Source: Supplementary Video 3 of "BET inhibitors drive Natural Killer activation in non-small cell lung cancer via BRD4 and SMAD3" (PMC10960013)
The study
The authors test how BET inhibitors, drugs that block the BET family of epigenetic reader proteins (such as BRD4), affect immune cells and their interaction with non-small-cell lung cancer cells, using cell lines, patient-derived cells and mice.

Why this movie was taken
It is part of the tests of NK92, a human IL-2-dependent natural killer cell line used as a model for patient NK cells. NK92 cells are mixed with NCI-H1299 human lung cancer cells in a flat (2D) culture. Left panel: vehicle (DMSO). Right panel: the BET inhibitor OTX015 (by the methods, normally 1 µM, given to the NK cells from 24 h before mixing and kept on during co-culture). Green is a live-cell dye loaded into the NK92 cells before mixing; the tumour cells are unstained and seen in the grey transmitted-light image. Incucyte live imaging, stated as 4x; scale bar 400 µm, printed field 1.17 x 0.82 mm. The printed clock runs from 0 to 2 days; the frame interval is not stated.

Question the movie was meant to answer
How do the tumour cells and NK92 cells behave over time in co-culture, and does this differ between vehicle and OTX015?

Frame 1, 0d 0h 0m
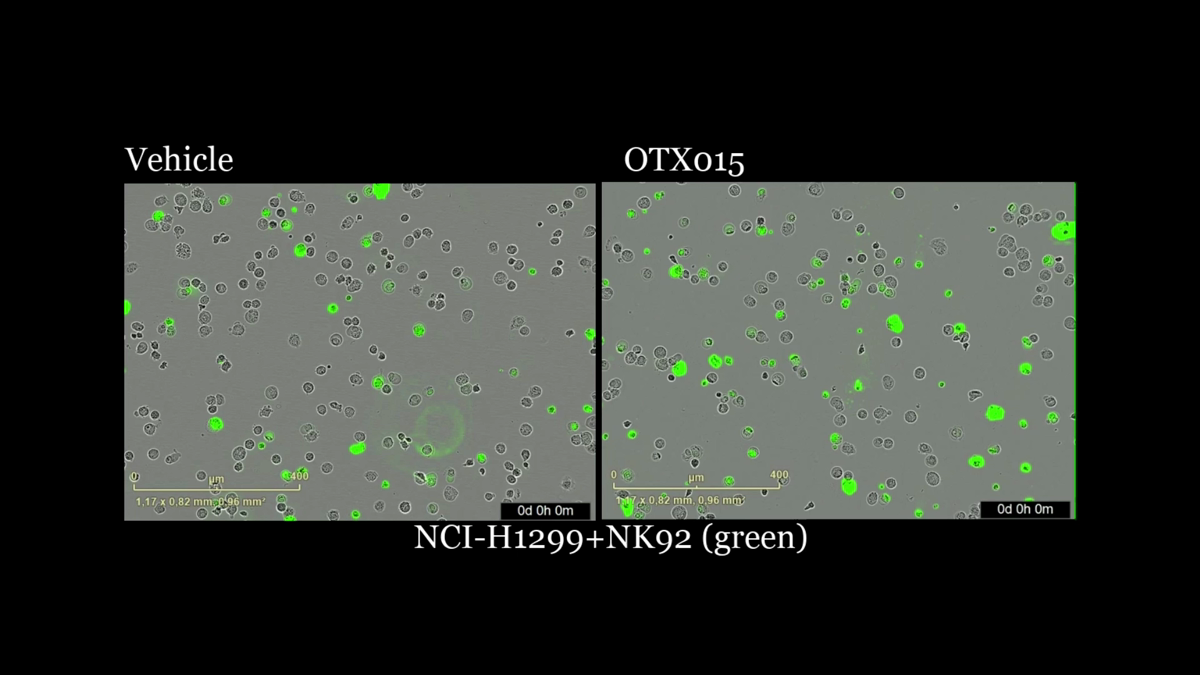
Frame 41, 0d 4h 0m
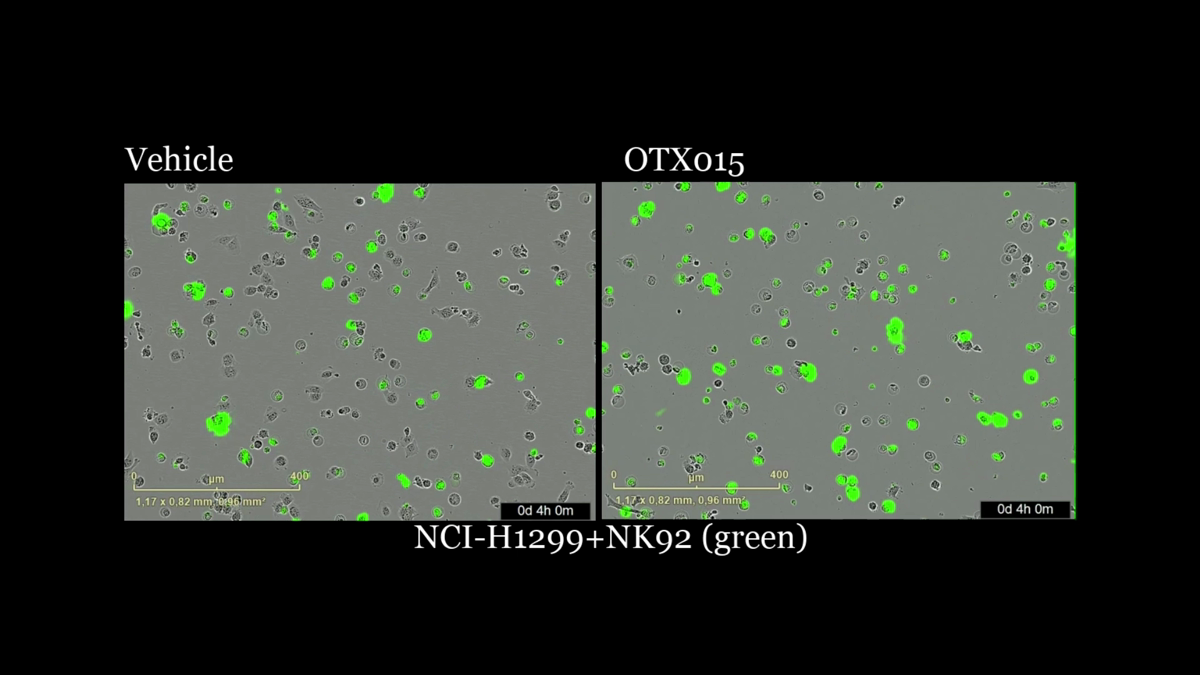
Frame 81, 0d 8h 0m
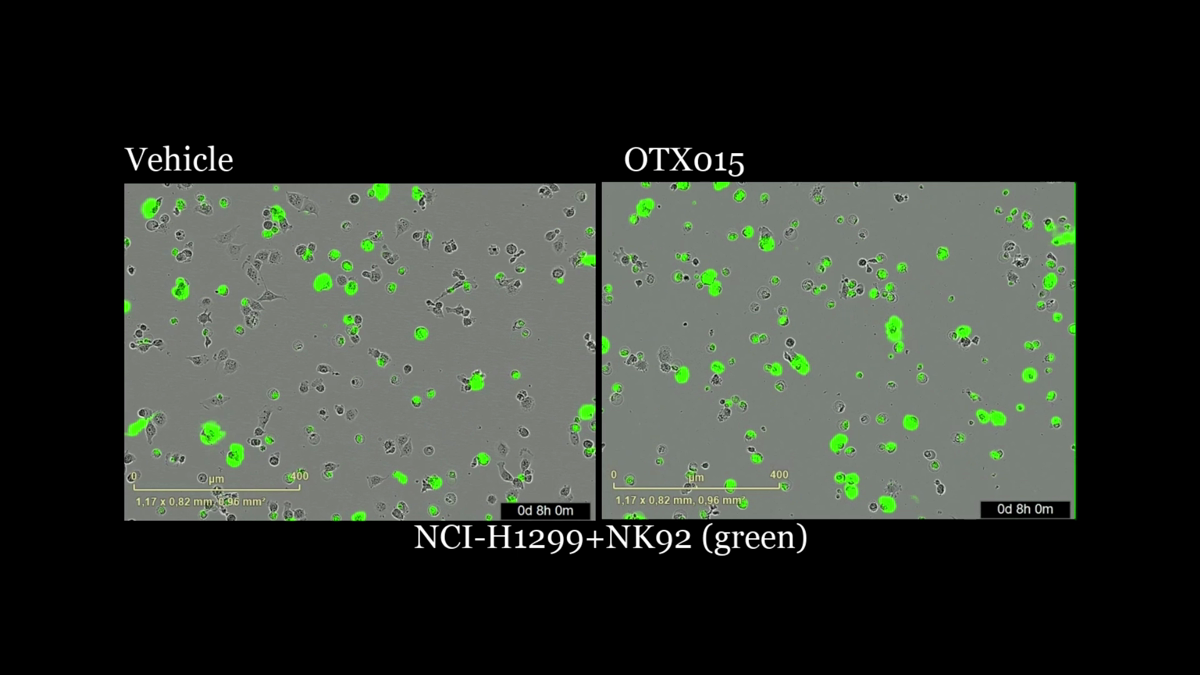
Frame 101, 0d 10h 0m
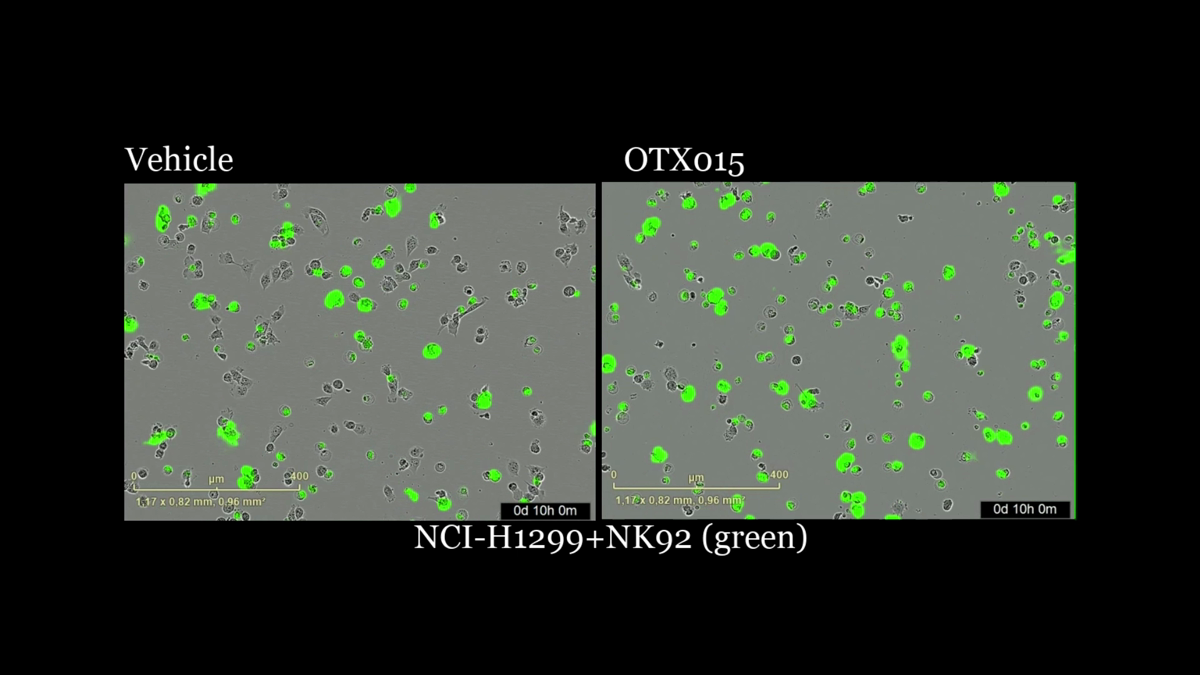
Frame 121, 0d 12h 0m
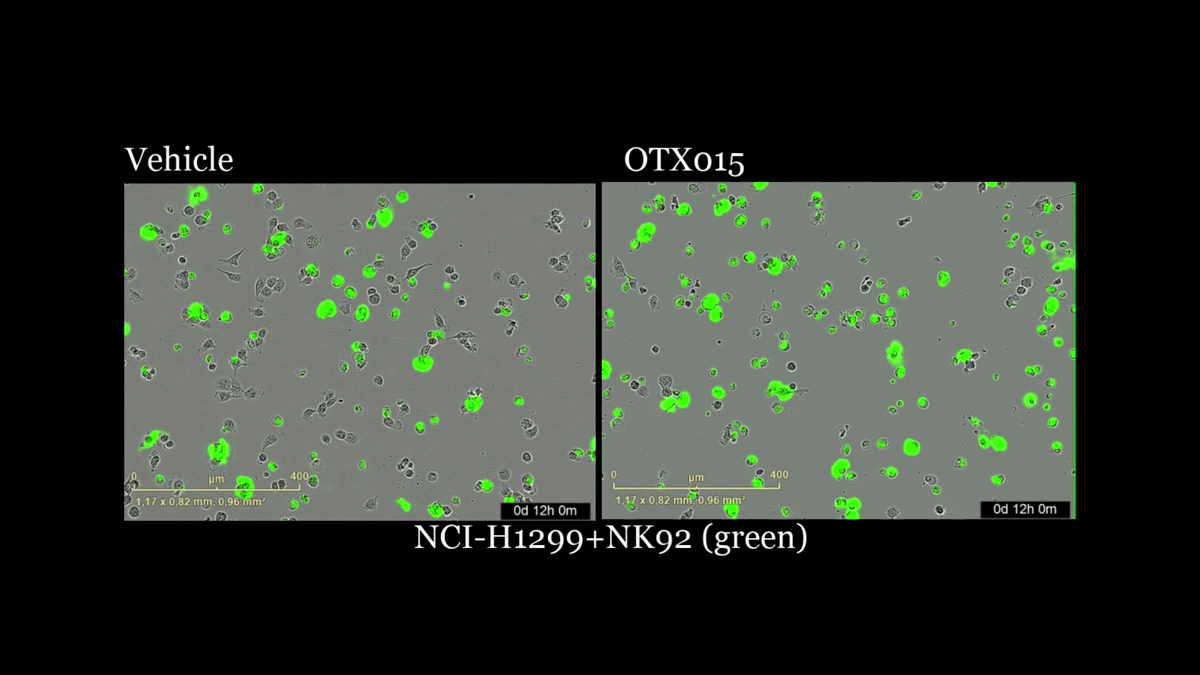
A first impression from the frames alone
The early death-like wave is fast, then nearly stops, and seems not to need a visible NK contact. Seen: about half of the followed unstained round cells change within 8 h, about half of these began more than 40 µm from any dyed cell, and they do not move together with a visitor. The wave then almost stops. Established: a related inhibitor, JQ1, lowers c-FLIP in lung cancer lines within hours and sensitises H1299 to TRAIL (PMC4741481). Inference: a soluble or carried-over factor, direct drug toxicity, or failure of freshly detached cells to attach fits better than one-to-one killing by visible NK92 cells. The plateau suggests a window of sensitivity that closes once a cell attaches. The drug-pretreated NK92 cells may also carry soluble killing factors into the mix.

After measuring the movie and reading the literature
Undyed cells turn green where they sit
By 8 hours, 25 of 55 undyed cells in the drug-treated well and 19 of 89 in the untreated well showed green at their own spot, many filling with it gradually, so in this movie green is not a safe label for killer cells and deaths without killer-cell contact cannot be shown.

What cannot be tested comes first. The movie holds one image per 2 h, has no death marker, and has one well per arm. It cannot show whether an NK cell touched each dying cell. The wells also began unequal: the OTX015 panel had 1.9 times the green area at 0 h, and cells were unattached in both although Methods say they were plated the day before.

The early change is real. Of undyed sites followed from 0 h, 25 of 55 with OTX015 and 19 of 89 with vehicle were green by 8 h, against 0.7% of empty sites. OTX015 is higher (p=0.003), but with one well each this is not a drug effect shown. Distance made little difference: 12/24 near and 13/31 far with OTX015, 4/17 and 15/72 with vehicle. So the distance claim holds in numbers, but vehicle shares it, and undyed OTX015 cells sat nearer green than random points to start with.

The first reader missed that undyed cells themselves become green. The signal rises gradually in 31 of 32 aligned cells, near the starting point. Traced backwards, 26/54 and 20/35 discrete green objects at 8 h lie on a cell undyed at 0 h, against 10-13% by chance. In eight hand-picked close-ups, five filled with green with no touching green cell, two lay against a large growing blob, and one was touched by a small green cell just before greening. I infer that these are mostly dying tumour cells taking up dye; cell identity, death and dye source are untested. Methods list both a cell dye and a death dye.

Several results weaken this reading. Video 1 shows little greening (5/66 and 4/92 sites). A spread, diffusely green cell does not fit a pure death dye. Static cells green from the start brighten in only 9/15 and 4/7. Green objects by size differ in motility in OTX015 but barely in vehicle. Saturated blobs spread beyond their outlines.

The plateau is soft: new greening per remaining cell stays level to about 12 h, then falls, so depletion explains part of it.

The paper plots an early death-dye rise with NK92 plus OTX015 in NCI-H23 spheroids (Suppl. Fig. 4F). BET inhibition sensitising H1299 to TRAIL is known. Contact killing, drug effect, poor plating and a soluble factor all stay open. What remains is a caution: in this movie green should not be read as NK cell without a second marker.

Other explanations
Items 1-4 concern cause of the early loss, 5-6 concern the green; they are not exclusive.
1. Contact killing by NK92 missed between images, about 50% as main cause of the OTX015 excess. For: small green movers, 1 of 8 close-ups with a touch just before greening; undyed cells sit nearer green than chance. Against: near 12/24 v far 13/31, though motile cells with 2 h sampling would give this too.
2. Direct OTX015 effect and/or poor plating, about 30%. For: cells round and unattached at 0 h in both wells although Methods say seeded the day before; vehicle 19/89 also green; unequal start; OTX015 alone slows H1299 (Fig 1E). Against: 1 uM is an IC50 at 72 h; a BET-inhibitor paper puts apoptosis at a later stage.
3. Soluble or carried-over factor, about 10-15%. For: no distance effect; JQ1 sensitises H1299 to TRAIL. Against: nothing here tests it; transwell, medium transfer and TRAIL/FasL blockade are missing.
4. Sensitivity window closing on attachment, <10%. Rate per remaining cell is roughly level to about 12 h.
5. Green is NK92 docking on or entering targets, about 25%. For: 1/8 close-up, off-centre green, positions favour cells. Against: gradual brightening within the old outline (31/32).
6. Display, bloom or alignment artefact explains all, about 5%. For: saturation and bloom. Against: 0.7% at empty sites, 5/8 isolated close-ups.

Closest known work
NEAREST OPENED: PMC10960013 (source), Suppl. Fig. 4F: early higher death-dye signal with NK92+OTX015. Same drug and effector; differs in line (NCI-H23), geometry and lack of single-cell data. Left over as new: only the single-cell note that undyed cells in Video 3 turn green in place in both arms, a caution about the label rather than new biology.
PMC4741481 (opened, passages): JQ1 lowers c-FLIP by 3 h and synergises with added TRAIL in H1299, 12-24 h; no NK cells. The first reader cited it correctly, but it does not test the movie.
PMC5059870 (opened, passages): JQ1 lowers FLIP and XIAP in KRAS-mutant NSCLC, boosts TRAIL apoptosis; apoptosis from BET inhibition comes later. No NK cells.
PMC10353338 (abstract only): DiI passes to unlabelled cells and labels dead cells; same kind of label problem, different dye and system.
PMC6481332 (abstract only): JQ1 makes neuroblastoma cells more resistant to NK killing; opposite direction.

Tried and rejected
MISSING TESTS, not possible with this material or with no calls left: contact before each death (needs minutes, not 2 h); tumour cells + OTX015 without NK; tumour cells + dye without NK; a second death marker; replicate wells; transwell, medium transfer, TRAIL/FasL blockade; blinded scoring of all strips.
DONE: site tracking with empty-site null; reverse tracing with random null; size match, 34-60 um class 21/45 OTX015 v 15/69 vehicle at 8 h, 25-34 um class 4/10 v 3/19.
REJECTED: pale-ghost score as a two-arm comparison, because moving or spreading vehicle cells leave their site; vehicle greening may be undercounted for the same reason. Motility as a class marker: clear in OTX015, weak in vehicle. Brightening of t0-green cells: mixed. Segmentation merges touching cells. Cells look large on the printed scale (~38 um with halo), so micrometres are relative.

